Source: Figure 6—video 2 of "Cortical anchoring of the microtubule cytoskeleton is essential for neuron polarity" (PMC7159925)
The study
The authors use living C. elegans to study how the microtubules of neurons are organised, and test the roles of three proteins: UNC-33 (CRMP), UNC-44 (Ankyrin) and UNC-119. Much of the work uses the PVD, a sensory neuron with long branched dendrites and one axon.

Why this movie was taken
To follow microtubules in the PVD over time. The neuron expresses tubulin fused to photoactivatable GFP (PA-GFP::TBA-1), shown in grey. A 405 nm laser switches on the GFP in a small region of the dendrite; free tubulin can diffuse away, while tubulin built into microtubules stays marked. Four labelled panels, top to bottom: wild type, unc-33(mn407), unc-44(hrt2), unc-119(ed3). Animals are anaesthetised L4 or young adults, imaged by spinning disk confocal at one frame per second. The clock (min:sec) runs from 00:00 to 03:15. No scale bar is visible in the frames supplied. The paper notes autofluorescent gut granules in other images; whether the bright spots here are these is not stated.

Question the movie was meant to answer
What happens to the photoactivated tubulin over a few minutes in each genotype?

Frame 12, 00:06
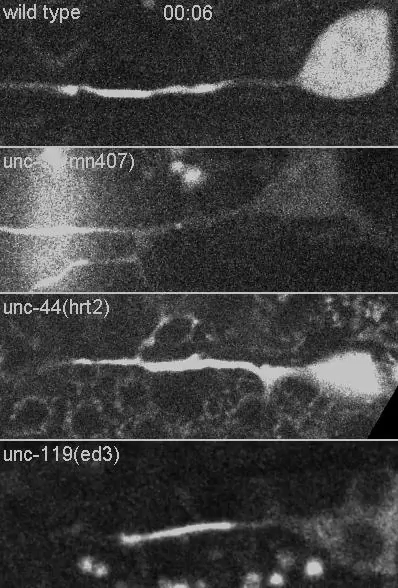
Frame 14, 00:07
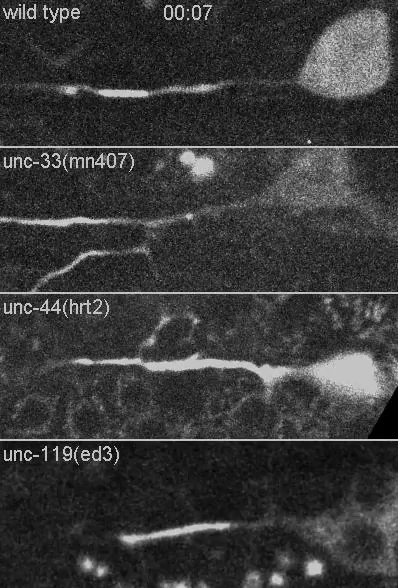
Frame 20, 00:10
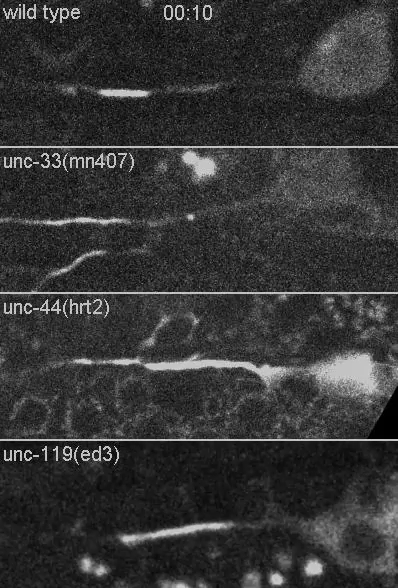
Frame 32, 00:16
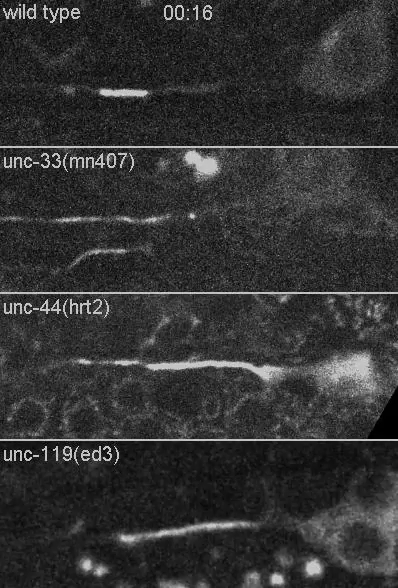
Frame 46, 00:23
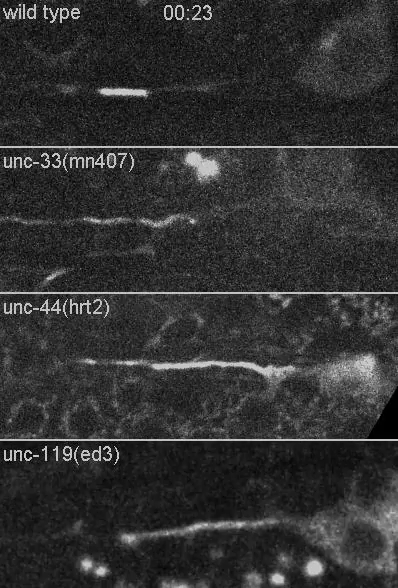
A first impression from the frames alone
Two processes of one unc-33 neuron slide marked microtubules independently and sometimes in opposite directions. Seen: between about 00:07 and 00:11 the branch mark retreats from the junction while the main mark moves toward the soma. From 00:11 to 00:16 both advance. Between 00:17 and 00:22 the branch mark runs back outward, nearly its own length in about five seconds, while the main mark still edges forward. Inference: whole-animal motion, cytoplasmic flow and one global pull are poor explanations, so direction is probably set locally within each process by mixed polarity, opposing motors or elastic recoil. The abrupt outward run looks more like a switch or release than steady gliding.

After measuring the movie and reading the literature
Microtubules slide independently in two branches of a neuron
In one worm neuron lacking the CRMP protein UNC-33, a marked microtubule bundle in a side branch moved out, in and out again at up to about 1 µm per second, while the marked bundle in the main dendrite advanced slowly toward the cell body; the cause was not tested.

What could not be tested comes first. This is one neuron and one pair of processes over 15 seconds. There is no live membrane marker, z-stack or polarity map of the branch, and no motor mutant with two marked processes. The cause is therefore untested, and the other two movies opened hold no comparable pair.

Neurons normally hold their microtubules still. Without UNC-33, which helps tie them to the cell cortex, they slide. In this unc-33 animal the beam marked the main dendrite and a side branch; the fill in Fig 6C shows them joined.

The movement is real. Over eight analysis settings the branch mark went outward by 20-30 px from 8 to 12 s, inward by 51-62 px to 18 s, and outward by 73-83 px to 23 s, the last at about 1 µm/s. The node at its base moved less than 2 px. The distal edge of the main mark advanced toward the soma in all three periods, by about 12, 22 and 15 px. So motion was opposite in 2 of 2 outward legs. The second is secure, since pattern matching agrees in 4 of 4 windows. The first is weaker: pattern matching there depended on the window and one window disagreed in sign.

Other results cut against a wider claim. Step-by-step correlation is 0.08 with a 95% interval from -0.45 to 0.57, so independence is not statistically shown. The branch mark dimmed and shortened in the last run. The main dendrite itself reverses later, so reversal is not special to the branch.

Local force in each process is the best explanation, about 75%. Whole-animal motion and a rigid common pull do not fit; a slack connection round the junction remains possible. The authors found no movement in 12 unc-33;unc-116 animals, and my measurement agrees in the one shown. That makes kinesin-1 a likely source here, by inference. 'Switch or release' is not established: one of two reversals happened at the node, and the run did not slow down as simple recoil would.

The paper reports both directions in 8 of 20 mutant animals and prints stills showing this branch, but its kymograph follows the main dendrite. I also opened Figs 7 and 8, the Fig 6 supplement and the reporting form. Nearest elsewhere is two-way sliding in fly axons. What is new is one branch trace, showing opposite motion in two processes of one neuron. It is a modest addition, consistent with the authors' mechanism.

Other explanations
Whole-animal or stage motion: below 3%. Node moves under 2 px, branch mark 73-86 px.
The process itself moving: about 3%. Node and faint branch outline stay put; the Fig 6C fill is one still, not a live marker.
Focus change as the whole explanation: about 5%. Both ends shift together and length is mostly 51-62 px from 9 to 17 s. Against me: signal and length do fall in the last run, so focus or foreshortening probably adds to its apparent speed.
Free tubulin diffusing or flowing: about 4% after 8 s; the packet keeps ends and reverses.
Growth and shrinkage of ends: about 3%; marked lattice does not translate that way.
One pull through connected microtubules bent round the junction: about 10%. The main pattern shifts only +14 to +16 px while the branch goes -73 to -83 px, so a rigid link is excluded, but a slack or compliant one is not. The step correlation is too imprecise to help.
Within local force, inferred only: mixed-polarity tracks or motor switching about 55%; recoil about 25% (lowered because speed does not decay); dynein or another opposing motor about 20%.

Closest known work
Nearest: PMC7159925 (source, opened): same neuron and movie, sliding in both directions in 8/20 mutant animals, kinesin-1 dependence. Left as new: the branch trace, and 1 neuron in which two processes move oppositely at the same time.
PMC4739764 (opened): photoconverted microtubules slide both ways in growing axons of cultured fly neurons, expected for antiparallel kinesin-1 sliding. Differs: developing axon, one process, one image per 30 s.
PMC9635824 (opened): microtubule array flows to the soma at about 0.5 µm/min, slower in the axon than in minor neurites. Similar: motion differs between processes. Differs: developing vertebrate neurons, at least 20 times slower than here, mostly retrograde, dynein-driven.
PMC3591006 (opened): proposes kinesin-1 slides plus-end-out microtubules out of worm dendrites.
PMC9714909 (opened): mature PVD shaft largely immobile; questions sliding through the kinesin-1 tail site.
PMC7904166 (opened): unc-33 disrupts PVD bundles; no sliding in the passages returned.
PMC8097519 (review): not accessible.

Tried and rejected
Granule drift marker failed (threshold lost it). Punctum on the main dendrite abandoned, the main mark runs into it. Centroid controls used the wrong rows for wild type and were noisy; replaced by lag correlation with unc-33 as positive control. Main pattern correlation for 8-12 s rejected as window-dependent, including one window with the opposite sign; replaced by edge tracking. For 12-18 s its r was only 0.51-0.71. Step correlation was uninformative. Claims withdrawn from my first version: that the main moved steadily 'throughout', that the animals in the flow paper were rat or mouse, and that recoil fits the run well. MAPH-1 movie unusable for paired tracking. The unc-44 loop was seen, not measured.

